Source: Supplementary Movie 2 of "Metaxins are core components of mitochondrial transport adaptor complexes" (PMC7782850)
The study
The authors label mitochondria in single neurons of living C. elegans, mainly the sensory neuron PVD, which has one axon and branched anterior and posterior dendrites. They compare wild type with mutants, including mtx-2, which lacks a normal metaxin 2, a mitochondrial outer membrane protein. The mtx-2 allele from their screen has an early stop codon; the movie description does not name the allele.

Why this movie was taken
It shows an mtx-2 mutant, for comparison with a wild-type movie made in the same way. Mitochondria in PVD are green (TOMM-20::GFP, a mitochondrial outer membrane marker). According to the methods, movies like this were taken around the cell body of L3 or early L4 worms under levamisole, on a spinning disk confocal. Single panel, anterior to the left. Frames are 6 s apart for 30 min; the printed clock is minutes:seconds (00:00 to 29:54). Scale bar 10 µm.

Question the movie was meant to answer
How do mitochondria in and around the PVD cell body behave over 30 min in an mtx-2 mutant?

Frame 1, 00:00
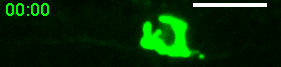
PVD makes most of its mitochondria's long-range supply from the cell body: motors carry the organelles along microtubules into the axon and two main dendrites, where they provide ATP and buffer calcium. In PVD, microtubules are known to point mainly plus-end-out in the axon and posterior dendrite but minus-end-out in the anterior dendrite, so kinesin-1 should drive export into the first two and dynein into the third. Metaxin 2 sits on the mitochondrial outer membrane and is classically linked to outer-membrane protein assembly. The movie asks whether mitochondria still leave the soma, and still move within it, when metaxin 2 is defective.

At the start, this mutant neuron holds nearly all its visible mitochondria in the soma. TOMM-20::GFP marks a dense, branched mass wrapped around a dim area, probably the nucleus; the signal is saturated, so single organelles and fusion cannot be resolved. One small mitochondrion lies about 1.5 µm beyond the posterior edge of the soma, at the base of a process, possibly the posterior dendrite. The anterior process shows only a faint trace without distinct mitochondria. This fits poor export, but one frame cannot separate failed exit from failed retention, and this field covers only the proximal neurites.

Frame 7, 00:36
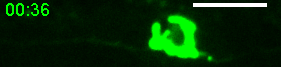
PVD's mitochondria make no visible net movement in this first half minute: none leaves the soma, and none travels along either process. The soma, its branched mitochondrial mass and the small posterior mitochondrion all shift together by about 1 µm, with back-and-forth steps along the way. This is the animal moving slightly despite levamisole, so position has to be judged relative to the cell.

Against the soma edge, the small mitochondrion keeps the same distance of about 1.5 µm. In other neurons, motor-driven mitochondria often move at a few tenths of a micrometre per second or more, so steady transport would have carried it several micrometres by now. It is probably paused, anchored or without engaged motors; a faint TOMM-20::GFP trace between it and the soma could be a thin tubule or just diffuse marker in the process. The short somatic branches also keep their shape, but pauses this long occur in healthy neurons too, so this is not yet evidence of a transport defect.

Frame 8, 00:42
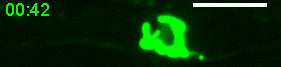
PVD's mitochondria stay where they were within the cell over these 6 s. The soma, its mitochondrial mass, the small posterior mitochondrion and the faint proximal processes all move about 1.2–1.3 µm toward the head together. Motors pulling on individual organelles would not carry the whole cell along, so this is most likely a small body movement despite levamisole. It is as large as the drift over the whole first half minute, but comes in a single frame interval.

Relative to the soma, the small mitochondrion keeps its gap of about 1.5 µm, within measurement error. It rides with the process, as expected if it sits inside the neurite, whether it is tethered there or simply has no active motors. The somatic branches and the dim, probably nuclear, area also keep their arrangement. No mitochondrion exits, but 6 s is too short to tell an export defect from an ordinary pause.

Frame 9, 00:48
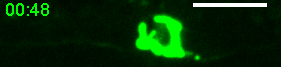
PVD's mitochondria show no transport of their own in this interval. The soma, its mitochondrial mass and the small posterior mitochondrion all shift about 0.5 µm further toward the head, continuing the previous move at less than half the step size. The shared direction and distance again point to slight body movement.

Measured from the soma edge, the small mitochondrion keeps its gap of about 1.6 µm. It has therefore stayed put through 48 s, including two successive displacements of the whole cell. That fits an organelle held in the neurite or lacking engaged motors, but the movement doesn't test how firmly it is attached, because the surrounding cytoplasm moves with it. The hooked and short somatic branches keep their arrangement around the dim, probably nuclear, area, so no extension, retraction or separation is resolved within the saturated mass. No mitochondrion enters either proximal process, and a normal pause remains possible.

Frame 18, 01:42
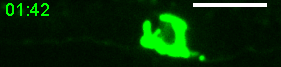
PVD's mitochondria remain parked for another 54 s: none leaves the soma, and none can be followed along either process. The soma, its mitochondrial mass and the small posterior mitochondrion jitter together, then shift about 0.6 µm toward the tail in the last 6 s, with a slight tilt of the whole cell. Such a shared, reversing motion is best explained by small body movements, not motor-driven transport.

Relative to the soma, the small mitochondrion still sits about 1.6 µm away, so it has now made no net progress for over 100 s. The faint TOMM-20::GFP bridge at its soma side persists, which favours a stable structure there, perhaps a thin tubule or marker in the neurite base, but doesn't show that the organelle is tethered. Slight unevenness along the anterior process is too variable between frames to count as moving mitochondria. The somatic branches keep their form, although saturation would hide rearrangements inside the mass. The longer stillness fits reduced export, but only the wild-type comparison can establish a defect.

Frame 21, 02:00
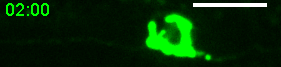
PVD may be releasing a little mitochondrial material toward the tail. At 02:00 a faint patch of TOMM-20::GFP appears in the posterior neurite about 1.4 µm beyond the small mitochondrion, where the shaft was evenly dim before. The patch is far dimmer than that organelle, at most about a sixth of its near-saturated signal, so it could be a very thin tubule, a small fragment or vesicle, or marker in the neurite. It appears as the whole cell shifts, so one frame cannot yet separate movement from a change in focus.

For the first 12 s the cell is nearly still. Then the soma, its mitochondrial mass and the small mitochondrion all shift about 0.8 µm toward the tail in one 6 s step, best explained by body movement. The small mitochondrion itself stays within about 0.2 µm of its place beside the soma. No distinct organelle enters the anterior process, and the somatic branches keep their form.

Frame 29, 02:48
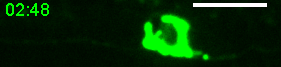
PVD sends a faint packet of TOMM-20::GFP along the posterior neurite. At 02:06-02:12 the packet forms a tail on the far side of the small mitochondrion, by 02:18 it stands apart as a compact patch about 2.2 µm away, and by 02:30 its peak lies about 3.5 µm away. That is about 0.07 µm/s, slow for sustained motor transport, and by 02:48 it has slowed and spread into an elongated band. A scrap of mitochondrion, a thin tubule or a vesicle carried by motors would fit. A focal plane sweeping along a sloping neurite is less likely, because the small mitochondrion and the anterior process keep their brightness. The packet is too dim to be called a normal mitochondrion, and its release from that organelle, rather than from the soma behind it, is only suggested.

The bright mitochondria do not leave. The small mitochondrion stays beside the soma, perhaps 0.1 µm farther out, while the whole cell drifts 0.4-0.5 µm toward the head. The somatic branches keep their arrangement.

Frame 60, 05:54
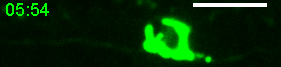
PVD's faint TOMM-20::GFP packet stalls in the posterior neurite. Its front creeps to about 4.5 µm beyond the small mitochondrion by 03:06-03:24, then the band dims into the general trace of the shaft by about 04:00. The signal may have spread out, left focus or stopped; no organelle is seen travelling farther. This looks like weak, unsustained transport, not delivery of a mitochondrion.

The small mitochondrion itself edges away from the soma by about 0.3 µm, leaving a gap of roughly 2.0 µm by 05:54. Slow motor pull could do this, but so could stretching of the neurite or tilt, and it is negligible beside sustained transport. Thus it remains effectively parked.

From about 03:48 this mitochondrion and the anterior process dim, then recover abruptly at 04:54 without a matching sideways jump. A shared, sudden recovery points to focus, not fission or loss of TOMM-20. The anterior process then shows as a clearer continuous trace, still without distinct mitochondria. The hooked branch looks slightly more slanted as the cell shifts, which tilt could explain.

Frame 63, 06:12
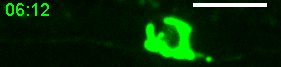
PVD's bright mitochondria stay parked for these 18 s. The soma, its mitochondrial mass and the small posterior mitochondrion shift together by only 0.1-0.2 µm toward the tail, and none of the bright organelles enters a process. The small mitochondrion keeps its place relative to the soma. Beyond it, the TOMM-20::GFP trace is brightest about 3.8 µm farther along the shaft, close to where the faint packet stalled. The same material may still lie there and have come back into focus, though a better-focused stretch of neurite would look alike. Either way, it does not advance as a distinct organelle.

In the anterior process, a slightly brighter stretch about 5 µm from the soma holds its place in every frame, so it is not a travelling mitochondrion. It probably reflects uneven marker or a part of the neurite in better focus.

The hooked branch keeps the slanted form it had at 05:54, and the small inner branch also persists. Somatic mitochondria therefore show no resolvable remodelling here, although saturation could hide exchange within the mass.

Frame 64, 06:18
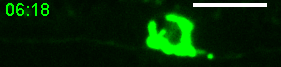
PVD's mitochondria make no move of their own in these 6 s, and none leaves the soma. The soma, its mitochondrial mass and the small posterior mitochondrion shift together by about 0.4–0.5 µm, mostly sideways to the body axis and slightly toward the tail. The anterior process barely moves sideways farther from the soma, so the tissue around the cell body is probably flexing locally, perhaps from residual muscle activity, rather than the whole animal sliding.

The small mitochondrion keeps its gap from the soma within measurement error, and the faint TOMM-20::GFP traces on both sides of it persist. The brighter stretch of the anterior process moves little and still does not behave like a travelling organelle.

The notch between the anterior-most somatic branch and the small inner branch looks sharper, by about 0.2 µm at most. A slight tilt could explain that, so it is not evidence of remodelling.

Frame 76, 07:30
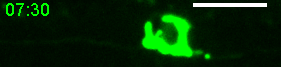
PVD's bright mitochondria remain parked for another 72 s: none leaves the soma, and the small posterior mitochondrion stays within about 0.1 µm of its place beside it. It has therefore made no further headway since its slight outward shift before 05:54. The soma, its mitochondrial mass and that mitochondrion together move about 0.4-0.5 µm toward the head, with a small step before 06:42, near stillness until 07:18, then another step by 07:30. This is again probably slight body movement, because the faint bridge between soma and mitochondrion persists.

The brighter stretch of the anterior process fades in place, and so does the band about 4 µm beyond the small mitochondrion. Fading without travel on both sides of the soma fits slight defocus or bleaching better than mitochondria departing. The inner somatic branch and its anterior neighbour look slightly thinner, with a clearer notch between them; dimming would shrink saturated outlines this way, so this is not evidence of fission. Both branches stay attached and keep their arrangement.

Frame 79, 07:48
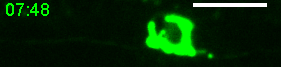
PVD's mitochondria still make no transport of their own: none leaves the soma, and none can be followed along the anterior process. The soma, its mitochondrial mass and the small posterior mitochondrion shift together by about 0.4-0.5 µm toward the tail, roughly half of it in the first 6 s, reversing the earlier headward drift. Faint spots outside the neuron move the same way, which strengthens the reading of body movement over motors acting on organelles. The small mitochondrion stays about 2.1 µm from the soma, so it remains parked after its earlier slight outward shift.

The tip of the small inner branch looks slightly more hooked toward the dim, probably nuclear, area, with a clearer gap beneath it from 07:36 onward. A thin tubule could be bending there, but the change is only about 0.1-0.2 µm. The branch, the small mitochondrion and its bridge also dim slightly, so a change in focus could equally explain it; the branch stays attached.

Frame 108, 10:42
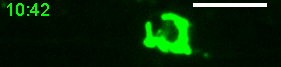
PVD's mitochondria still stay with the soma for another three minutes, and none can be seen entering either process. The soma, its mitochondrial mass and the small posterior mitochondrion jitter together and end about 0.4-0.6 µm closer to the head, so the animal probably moved slightly. The small mitochondrion remains parked about 2.1 µm from the soma.

TOMM-20::GFP fades gradually in the anterior process, the small mitochondrion and its bridge to the soma, and by 10:42 the process is almost invisible. The inner somatic branch fades too, its tip showing as a separate-looking dot from about 08:30-09:18. Defocus, bleaching or both could explain this, since no organelle is seen leaving; a dimming stalk could also make the tip look detached. Faint export would now be harder to detect.

The somatic mass also shows deeper indentations along its lower edge and thinner branches. Falling signal in a saturated image would expose boundaries between closely packed mitochondria or tubules, so this is not evidence of fission.

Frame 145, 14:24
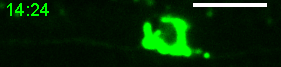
PVD's mitochondria still do not leave the soma, and the small posterior mitochondrion remains about 2.2 µm from it, with no lasting advance. TOMM-20::GFP returns in this organelle, the inner somatic branch and the anterior process at 11:18-11:24, weakens again from about 12:24, then jumps back within 6 s at 13:54 and stays strong at 14:24. Spots outside the neuron brighten too, while the hooked branch thins and blurs at its edge, and the cell barely moves sideways. These sudden, opposite changes fit a shift of the focal plane, perhaps refocusing or a small tilt. The earlier fading was therefore mostly defocus rather than bleaching, and the deeper indentations of the somatic mass, now largely filled in, were not fission.

In sharper focus, the neurite beyond the small mitochondrion shows as a faint trace without further bright mitochondria, and the anterior process is similarly bare. The bridge now includes a brighter bead that stays in place, perhaps a second small mitochondrion or a swelling on a thin tubule. Persistent absence of bright mitochondria leaving fits impaired export.

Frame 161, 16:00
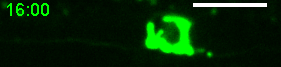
PVD's mitochondria still stay with the soma for another 96 s, and none can be followed into either process. The soma, its mitochondrial mass and the small posterior mitochondrion jitter together: slightly tailward, back toward the head by 15:12, then tailward again, ending about 0.4 µm closer to the tail. Spots outside the neuron follow, so body movement explains this better than motors pulling on organelles.

The small mitochondrion keeps its place relative to the soma, still parked. By 16:00 it and its bridge look dimmer, and the bead between them is less distinct but has not moved along the neurite. That is probably another slight loss of focus, since no separated organelle appears. The faint neurite beyond it and the anterior process remain without distinct mitochondria.

The inner somatic branch looks a little slimmer, with a clearer notch beside it, but stays attached. In a saturated signal, tilt or focus could produce this, so neither fission nor remodelling is shown.

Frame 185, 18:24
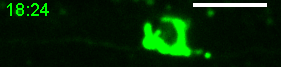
PVD's mitochondria still stay with the soma, and none can be followed into either process over these 144 s. The soma, its mitochondrial mass and spots outside the neuron drift about 0.4 µm toward the head, mostly after 16:48, again best explained by body movement. The small posterior mitochondrion follows by about 0.1 µm less. Tilt could produce that, and even if real it would be negligible beside motor-driven transport, so it remains parked.

At 17:54 the free arm of the hooked branch suddenly fades and its outer bend blurs, while the small mitochondrion, which was dimmest near 17:12, brightens along with the anterior process and the outside spots. The same opposite changes occurred earlier, so the focal plane has probably shifted through the cell again; the arm is not shown to retract or detach. With the anterior process clearer again, it still carries no distinct mitochondria, which supports an empty proximal shaft.

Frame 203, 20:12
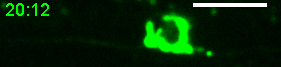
PVD's mitochondria still stay with the soma, and none can be followed into either process over these 108 s. The soma, its mitochondrial mass and the small posterior mitochondrion jitter, then end about 0.2-0.3 µm closer to the tail and slightly sideways. Spots outside the neuron move in the same direction, so this is again body movement. The small mitochondrion lies no farther from the soma than at 18:24, so the slight widening seen then was not the start of transport. It remains parked, and the bead in its bridge has not advanced either.

The free arm of the hooked branch regains its signal and thickness, mostly by 20:12, while the anterior process dims. This reverses the previous change, which supports a shift through focus and argues against retraction or detachment of the arm. The mitochondrial mass is therefore stable at this resolution, although saturation could still hide exchange within it.

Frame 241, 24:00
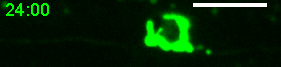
PVD's bright mitochondria still stay with the soma over these 228 s. The small posterior mitochondrion remains parked within about 0.2 µm, and the bead in its bridge has not advanced. Soma and organelle end only about 0.2 µm sideways together, which is again body movement.

At 23:00-23:36 a faint thickening far along the anterior process, about 15-18 µm from the soma, may creep some 2.5 µm toward the cell body (about 0.07 µm/s) before it stops. It is close to the noise and much dimmer than the small mitochondrion, so it could be a little moving membrane or only uneven marker; it does not reach the soma.

The free arm of the hooked branch nearly disappears in one 6 s step at 21:30, then returns gradually to its former length by 24:00. As it fades, the small mitochondrion, the inner branch and a spot outside the neuron look brighter, and they weaken as it returns. The cell hardly moves sideways at the step, so a sudden shift of focus, perhaps refocusing, followed by slow drift explains this best. The arm therefore did not retract and regrow. Both proximal shafts show only faint traces without distinct mitochondria.

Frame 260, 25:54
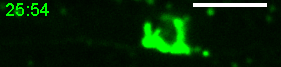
PVD's mitochondria still stay with the soma for another 114 s, and the small posterior mitochondrion keeps its place beside it. The bead in its bridge hasn't advanced either.

Until 25:36 the mitochondrial mass holds its form while the small mitochondrion, inner branch and anterior process slowly dim. By 25:54 this reverses: they and spots outside the neuron brighten, the inner branch thickens, and the hooked branch's free arm nearly vanishes. A blurred trace remains where the arm was, which favours loss of focus over retraction or fission. Over the whole interval the cell moves about 0.4 µm toward the head and slightly sideways, but less than 0.2 µm of that comes with the sudden change. This repeats the slow drift and abrupt reversal seen before, so refocusing explains it at least as well as a twitch of the animal.

A faint bead in the anterior process at 25:54 cannot be followed and may be uneven marker, so no export is shown.

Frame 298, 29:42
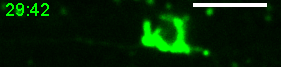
PVD's mitochondria still stay with the soma over these 228 s, and the small posterior mitochondrion keeps its place within about 0.1 µm. The bridge looks more continuous and its bead less distinct, which favours a thin tubule or marker in the neurite base over a second organelle.

In the anterior process, the faint bead noted at 25:54 recurs at the same site as a slightly brighter stretch, so it was not a travelling mitochondrion. The hooked branch's free arm strengthens by 27:12, dims, strengthens at 29:06 and weakens again, while the inner branch slims and thickens in opposition. This is again a shift through focus, not retraction or remodelling.

With no bright mitochondrion entering either proximal neurite, mtx-2 loss could impair a step shared by kinesin- and dynein-driven export, such as coupling motors to the outer membrane. The movie itself doesn't show this: defective mitochondrial protein assembly could act indirectly. Later work in C. elegans describes MTX-2 with MIRO-1 as a proposed adaptor core for both motors, which makes direct coupling plausible [PMC10369933].

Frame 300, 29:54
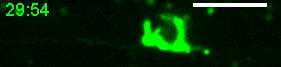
PVD ends the half hour with its bright mitochondria still in the soma: none has entered either proximal neurite, and the small posterior mitochondrion lies only about 0.6 µm farther out than at the start, with nearly all of that gained before 06:00. In these last 12 s the soma, that organelle and spots outside the neuron shift together by only about 0.1 µm toward the tail and sideways, so this is residual body movement. The branches keep their arrangement, and the anterior process stays a faint trace without a travelling organelle.

The long stillness of the bright organelles fits impaired export better than a brief pause would. The faint packet that crept a few micrometres along the posterior neurite near 02:00-03:00 suggests that movement there is not wholly blocked. The cause remains open: motors may fail to engage, mitochondria may be held in the somatic mass, or the organelles may be too connected to release transportable pieces. No other cargo is labelled, so this movie cannot show whether microtubule transport in general still works.

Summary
Neurons supply their axons and dendrites with mitochondria by coupling the organelles to kinesin and dynein, which carry them along microtubules. In this mtx-2 mutant, PVD keeps nearly all its visible mitochondria in a branched somatic mass around a dim, probably nuclear, area. From 00:00 to 29:54 no bright mitochondrion leaves.

One small mitochondrion sits at the base of a posterior process. It edges about 0.6 µm outward relative to the soma, nearly all before 06:00, then stays parked. Near 02:00 a much fainter TOMM-20::GFP packet appears just beyond it, creeps along the neurite at about 0.07 µm/s, and stalls and fades about 4.5 µm away by 03:24.

The cell also shifts as a whole, through body movement. The hooked branch fades suddenly (17:54, 21:30, 25:54) while other structures brighten, which fits a change of focus rather than retraction.

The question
In this mutant, PVD's mitochondria stay in the soma for 30 minutes. The only traffic seen is the faint posterior packet (02:00-03:24) and perhaps a still fainter thickening creeping toward the soma far along the anterior process (23:00-23:36). The somatic mass keeps its arrangement.

The wild-type movie looks very different. There, a bright mitochondrial tubule in the anterior process extends and retracts by several micrometres; near 11:54 a 3 µm piece separates from its tip, travels about 15 µm toward the head in under three minutes and leaves the field. The mutant shows no such tubule and no such release. The contrast is strong but rests on one neuron of each genotype. Saturation hides movement, fusion and fission inside the mass, defocus can hide faint organelles, and neither movie shows which step fails.

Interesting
First, the mutant lacks the step before release. In wild type the tubule extends into the neurite and only then breaks; mitochondria leaving other C. elegans cell bodies are also reported to extend first, then divide [PMC10369933]. The mutant's short somatic branches never reach into the anterior process, so missing pull explains the picture better than missing fission alone. Tracking somatic tubule tips at lower exposure in several animals, and comparing drp-1 mutants, would test this.

Second, the faint packet shows that something carrying TOMM-20::GFP can still move a few micrometres. It could be a mitochondrial scrap, a thin tubule or a vesicle; a focus sweep along the neurite is less likely because neighbouring structures kept their brightness. A matrix marker imaged together with TOMM-20 would tell. Residual transport would be no surprise: in other C. elegans neurons some mitochondria still reach the axon without mtx-2, but none without both mtx-2 and miro-1 [PMC10369933].

Third, with no bright mitochondrion leaving at either end, the defect may be shared by kinesin- and dynein-driven export. MTX-2 and MIRO-1 have been proposed as an adaptor core for both motors [PMC10369933], and PVD neurites lose most mitochondria without MIRO-1 [PMC7904166]. This movie alone cannot exclude disturbed microtubules or general transport. Imaging microtubule polarity and another cargo, and restoring MTX-2 only in PVD, would separate these possibilities.

